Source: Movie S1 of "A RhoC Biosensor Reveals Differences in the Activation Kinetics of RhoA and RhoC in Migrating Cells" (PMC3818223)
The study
The authors built a FRET biosensor for the GTPase RhoC and used it alongside an existing RhoA biosensor, to compare where and when the two closely related proteins are active during cell protrusion, retraction and macropinocytosis.

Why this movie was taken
It is one of two RhoA examples for the protrusion comparison. Part of a living mouse embryonic fibroblast (MEF) expressing the RhoA biosensor is filmed on fibronectin (5 µg/ml); no drug or stimulus is mentioned for this movie. Single panel. Colours show the FRET/CFP ratio, not protein amount: a higher ratio means more active RhoA. The colour bar runs from 1 (black/purple, low) through blue, green, yellow and red to 1.4 (white, high). Black outside the cell is background. The paper warns that the outermost few pixels can contain masking errors because signal is low there. 40X, 2x2 binning; one frame per 60 s for about 30 min; printed clock 00:00:00 to 00:29:00; scale bar 10 µm.

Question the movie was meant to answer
Where in the cell is RhoA active, and how does this activity change over time as the cell edge moves?

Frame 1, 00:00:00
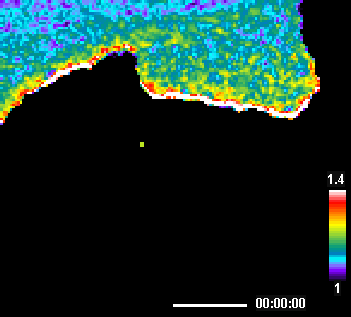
A fibroblast spreading on fibronectin keeps remodelling its edge. Actin polymerisation pushes out thin lamellipodia, integrin adhesions anchor them, and actomyosin contraction pulls back what is not held. RhoA is a switch in this system: GEFs load it with GTP at the membrane, GAPs turn it off, and GDI keeps the inactive pool in the cytosol. Active RhoA can drive formins such as mDia, which elongate actin filaments, or ROCK, which raises myosin II contractility, so activity at an edge could accompany either advance or withdrawal. The biosensor's FRET/CFP ratio shows where the switch is on, and the movie asks how that pattern follows edge movement.

At the start, this fibroblast already has RhoA activity polarised to its margin. The ratio is near maximal in a band roughly a micrometre or less wide along the front of a broad lobe and the neighbouring oblique edge, then falls through intermediate values in the lobe to its lowest in the deeper cell body. The band is thicker than a pixel or two and grades inward, so masking error alone is unlikely to explain it, although its outermost rim is uncertain. The lobe's flanks, including the side facing the notch, are mostly less active, so activation is regional. One frame cannot show which edges are advancing.

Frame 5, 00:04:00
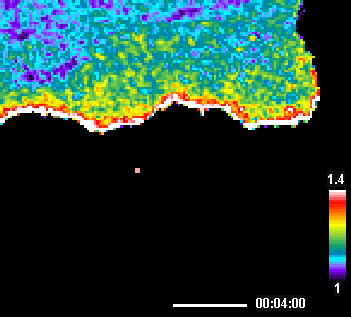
The fibroblast is spreading by filling its notch, and RhoA activity stays at the margin as the membrane moves out. The notch is gone by 2 min, and over the next two minutes a new bulge forms there, so the edge gains roughly 10 µm in 4 min, mostly in this sector. During the first minute the deepest part of the notch has a gap in the RhoA band. By 2 min the band is continuous, and it rides the advancing tip with a graded zone several micrometres deep behind it. This suggests that RhoA is repeatedly reactivated at the new edge and turned off behind it, probably by local GEFs and GAPs, perhaps supporting mDia-driven actin assembly.

The old lobe fluctuates. At 1 min its middle carries a thickened rim backed by a small low-ratio patch, probably a ruffle folding up; this part withdraws about 1 µm by 2 min, while the lobe's far end pushes out about 2 µm. The ratio at the margin stays high throughout, so high RhoA activity accompanies advance here but does not by itself specify direction. The actin machinery and ROCK are not imaged.

In the cell body about 5 µm behind the front, a low-ratio arc appears at 4 min where there was none a minute earlier. It could be a dorsal ruffle starting, since a raised fold would hold more inactive cytosolic sensor, or a local drop in RhoA activity.

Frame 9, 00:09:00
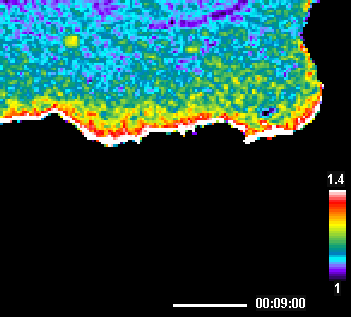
The fibroblast does two things at once: it fills another concavity at its edge, and in the cell body behind it a ruffle appears to close into a macropinosome. The low-ratio arc of 4 min becomes a ring-like band roughly 12 µm across at 5 min, close to the bottom of the ratio scale. By 7 min it has drawn together into a compact patch away from the front, and by 8 min it is breaking up, leaving a round active spot about 1.5 µm wide, which is larger and more active at 9 min. Circular dorsal ruffles contract and collapse into macropinosomes in this way (PMC5481797), and in another RhoA-sensor fibroblast of this study filmed with DIC, a low-ratio ring is the ruffle and the active spot the new vesicle. So RhoA is probably low in the ruffle, or masked by inactive sensor in a thick fold, and switched on around closure. With no DIC here, the vesicle is inferred.

The recess between the two lobes barely moves in the first minute, then fills progressively from the younger bulge toward the older lobe. By 9 min the edge there is about 4 µm further out and the remaining dip has shifted along the margin; the lobes' tips gain only 1–2 µm.

At 5 min the younger bulge's steep flank facing the recess has little RhoA activity, but by 7 min, as that flank spreads, a continuous active band covers it. This repeats the earlier notch gap and fits local GEF recruitment at new protrusion, although one frame a minute cannot show whether RhoA leads or follows. The stretch on the bulge's other side withdraws up to 1 µm at 8 min and re-advances while staying active, so direction again depends on more than RhoA.

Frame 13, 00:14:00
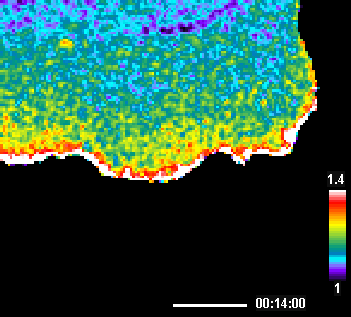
The fibroblast keeps pushing its front outward, and its RhoA-active margin travels with it. Most of this front gains 3–7 µm in 5 min, whereas the end near the side flank gains only about 2 µm. In the cell body, the round active spot left by the collapsed ruffle persists at about 1.5–2 µm wide, with a ratio well above its surroundings, and shifts only about 1 µm. This is what a macropinosome with lasting RhoA activity would look like, and its near-fixed position shows that the front's advance is genuine spreading.

The advance is uneven. The central lobe's tip moves several micrometres along the edge by 10 min, and by 13 min the neighbouring stretch has caught up. That stretch then withdraws about 1 µm while the lobe surges 1–2 µm. Both keep a near-maximal band, again fitting RhoA serving both phases, perhaps through mDia and ROCK.

Behind the front, moderate activity now extends deeper, roughly 5 µm or more in places. Activation may be outpacing GAP/GDI shutdown, or active RhoA may be spreading inward. It is deepest behind the stretch that then retreats, but one cycle cannot establish cause. The upper side flank instead withdraws about 1 µm with modest rim activity that barely changes, so retreat here does not need strong RhoA activity.

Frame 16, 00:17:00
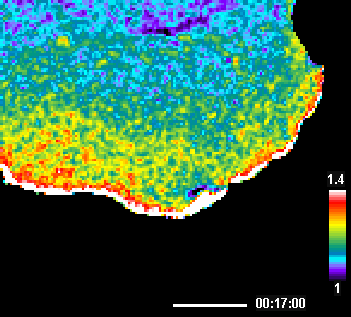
The fibroblast enters a faster spreading phase, and active RhoA now occupies a deep zone behind the front as well as its rim. The concavity beside the central lobe fills by about 3 µm in the first minute. The lobe's tip then surges about 3 µm by 16 min and slows to under 1 µm in the next, while the stretch on its other side gains 3–5 µm, fastest in the last minute beside the lobe. The near-maximal margin persists throughout.

Behind that stretch, the elevated zone strengthens and reaches roughly 10 µm inward, though most of the stretch does not withdraw. This weakens the earlier hint that deep activity precedes retreat; activation probably outpaces GAP/GDI shutdown across this lamella.

At 17 min, a thick high-ratio crescent on the lobe's flank is backed by a thin slit of very low ratio. An actin-driven ruffle folding back could produce it, as the dorsal ruffle at 4–7 min also read low, but so could movement between the FRET and CFP exposures, so one frame cannot establish a RhoA change or a new macropinosome. The active spot in the cell body persists.

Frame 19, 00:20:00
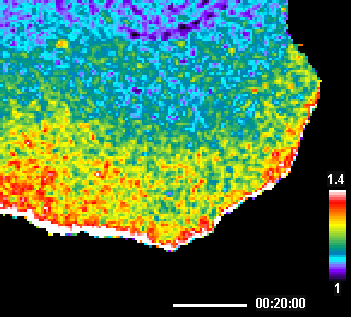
The fibroblast sustains its fast advance, and newly formed lamella keeps RhoA active well after the edge has passed. The stretch beside the central lobe moves out almost steadily, at nearly 2 µm per minute, while the lobe's tip advances at 1.5–2 µm per minute until 19 min, then nearly stalls and shifts along the margin. Both retain a near-maximal rim.

Behind that stretch, the elevated zone strengthens and deepens to roughly 12–15 µm. Its inner border hardly moves, so it widens mainly because the edge advances, which argues against active RhoA spreading inward. GEF activation probably continues there, or GAP/GDI shutdown lags. A thinner lamella, with proportionally more membrane-bound RhoA, could contribute; the cell body stays low, making uniform bleaching drift unlikely.

The bright crescent and low-ratio slit vanish within a minute without leaving a visible vesicle, unlike the ruffle at 4–8 min, whose active spot is still present. This fits a brief edge ruffle or motion mismatch rather than a second macropinosome. The side flank makes little net progress.

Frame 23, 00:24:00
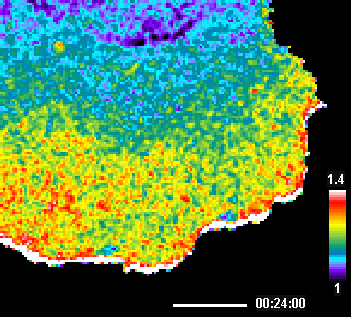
The fibroblast keeps spreading but more slowly and in steps, while its RhoA-active lamella widens. The steady stretch gains about 4 µm, half its earlier rate. It becomes scalloped and nearly stalls from 22 to 23 min, then moves out 1–2 µm as the dips fill. The lobe's tip slows from about 1 µm per minute to almost nothing. Its flank withdraws 1–2 µm after 22 min with a near-maximal rim, so active RhoA again accompanies both phases, perhaps through mDia and ROCK.

The elevated zone now runs behind the lobe and toward the side flank, reaching nearly 20 µm deep behind the steady stretch. Its inner border there still hardly moves, supporting slow inactivation in new lamella, although its strongest patch has become more diffuse.

The upper side flank withdraws about 2 µm with mostly moderate activity, and a thin, RhoA-active spike projects below it. Small low-ratio patches behind the rim resemble the earlier slit, so they are probably ruffles or motion mismatch.

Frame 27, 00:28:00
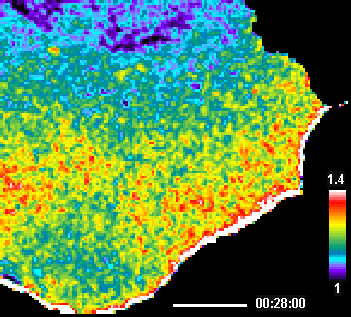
The fibroblast speeds up again at its steady stretch, and RhoA activity there splits into a thin active rim with a quieter lamella behind. This front gains about 6 µm, mostly at roughly 1.5 µm per minute, and reaches the field limit by 28 min, so its apparent rim gap there is unreliable.

Behind the tip, the ratio falls from 25–26 min onward. By 28 min, a low-to-moderate patch about 10 µm across covers new lamella and part of the formerly active zone; activity further inward persists. GAP/GDI shutdown has probably caught up locally, perhaps through Rac–p190RhoGAP antagonism known from other cells. This limits my earlier claim that new lamella stays active, and weakens thinness as its explanation.

Near the stalled corner, activity instead rises, arguing against uniform bleaching. The intervening oblique edge briefly withdraws about 1 µm at 26 min, then refills, with its rim active throughout. The spike's base broadens into an active corner, while the less active upper flank withdraws 2–3 µm.

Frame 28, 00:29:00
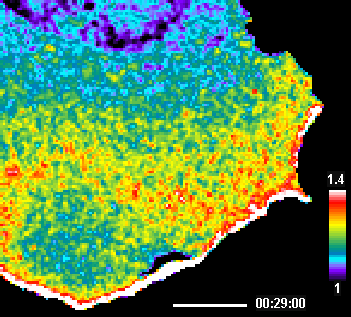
The fibroblast switches from advance to partial withdrawal at its steady stretch, and active RhoA remains concentrated in the rim. Both sides of the tip pull back about 1–2 µm within the minute, leaving a pointed apex. The near-maximal rim is now continuous there, consistent with the gap at 28 min coming from the field limit. The quieter patch behind it persists, so this retreat needs no deep zone of elevated RhoA. ROCK–myosin pulling or weakened adhesion could drive it.

The adjoining oblique edge instead advances up to about 2 µm, and the active corner extends a short spike. A thickened rim there is backed by a slit of very low ratio about 6 µm long, resembling the one at 17 min; a ruffle or motion between exposures is likelier than true RhoA loss. The active spot formed at 8 min is still visible in the cell body, so RhoA activity on this presumed macropinosome outlasts the ruffle by more than 20 min.

Over this movie, RhoA activity consistently favours the dynamic front through advance and withdrawal, while activity behind it rises and falls regionally; the upper flank retreats with less.

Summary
In this fibroblast, RhoA appears to be switched on repeatedly at the moving edge, probably by local GEFs, and off behind it by GAPs and GDI. The biosensor reports only the switch; actin, mDia and ROCK–myosin were not imaged. At 0 min a near-maximal ratio lines most of the front but not the notch's steep side. By 4 min the notch has filled and carries a continuous active rim, and from 5 to 9 min a second recess does the same. Meanwhile, in the cell body, a low-ratio ring forms at 4–5 min, contracts by 7 min and leaves a small active spot from 8 min to the end, probably a dorsal ruffle closing into a macropinosome. The front then advances in uneven steps, fastest at the steady stretch at 17–20 min (nearly 2 µm per minute), gaining roughly 20–30 µm there over the movie. From about 10 min, and strongly by 17–24 min, moderate-to-high activity fills the new lamella, nearly 20 µm deep in places. From 25–26 min a quieter patch forms behind the leading tip. At 29 min the tip withdraws 1–2 µm with its rim still active.

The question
RhoA is most active in a narrow band at the dynamic front, lower in the lamella and lowest in the cell body (0, 9, 17, 24 and 29 min), apart from the presumed macropinosome. The band travels with the edge and appears on newly spreading stretches (1–4 and 5–9 min). It persists through small withdrawals (1–2, 8, 13–14, 22–24 and 29 min) at nearly the same ratio as during advance, so activity marks a dynamic edge rather than its direction. Much of the outermost micrometre sits at the top of the displayed range, however, so changes above 1.4 would be hidden. The deeper zone varies regionally. The movie answers "where" clearly and "when" only partly: one frame a minute cannot show whether RhoA leads or follows movement, withdrawals are small, this is one cell, and the outermost rim may include masking error.

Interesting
1. A low-ratio ring about 12 µm across closes within about 3 min and is replaced by a 1.5–2 µm active spot that lasts over 20 min (4–29 min). It probably is a circular ruffle forming a macropinosome on which RhoA is switched on at closure; a DIC-filmed cell of this study shows the same sequence. The events are fairly certain, the identity likely. Test: add fluid-phase dextran and DIC, image faster, and use a non-responsive sensor to see whether the dark ring is only a thick fold.

2. A quiet patch about 10 µm across forms in the active lamella behind the tip (25–29 min) while activity rises near the stalled corner. Local GAP activity, perhaps Rac-driven, could cause it. The drop is fairly certain, its cause is not. Test: co-image Rac activity, deplete p190RhoGAP and use a non-responsive sensor.

3. The upper side flank withdraws roughly 7 µm overall with mostly low-to-moderate RhoA activity. Retraction there may rely on adhesion loss or tension transmitted from elsewhere. Moderately sure, from one flank. Test: image paxillin and myosin light chain, inhibit ROCK, and compare RhoC activity.

4. A separate low-ratio arc in the cell body lasts the whole movie, deepens, and shifts about 9 µm sideways and 3 µm toward the front (9–29 min). Unlike the ring, it never closes, so it may outline a moving nucleus or thick perinuclear region. The shift is fairly certain, the identity is a guess. Test: label the nucleus and use confocal sections.

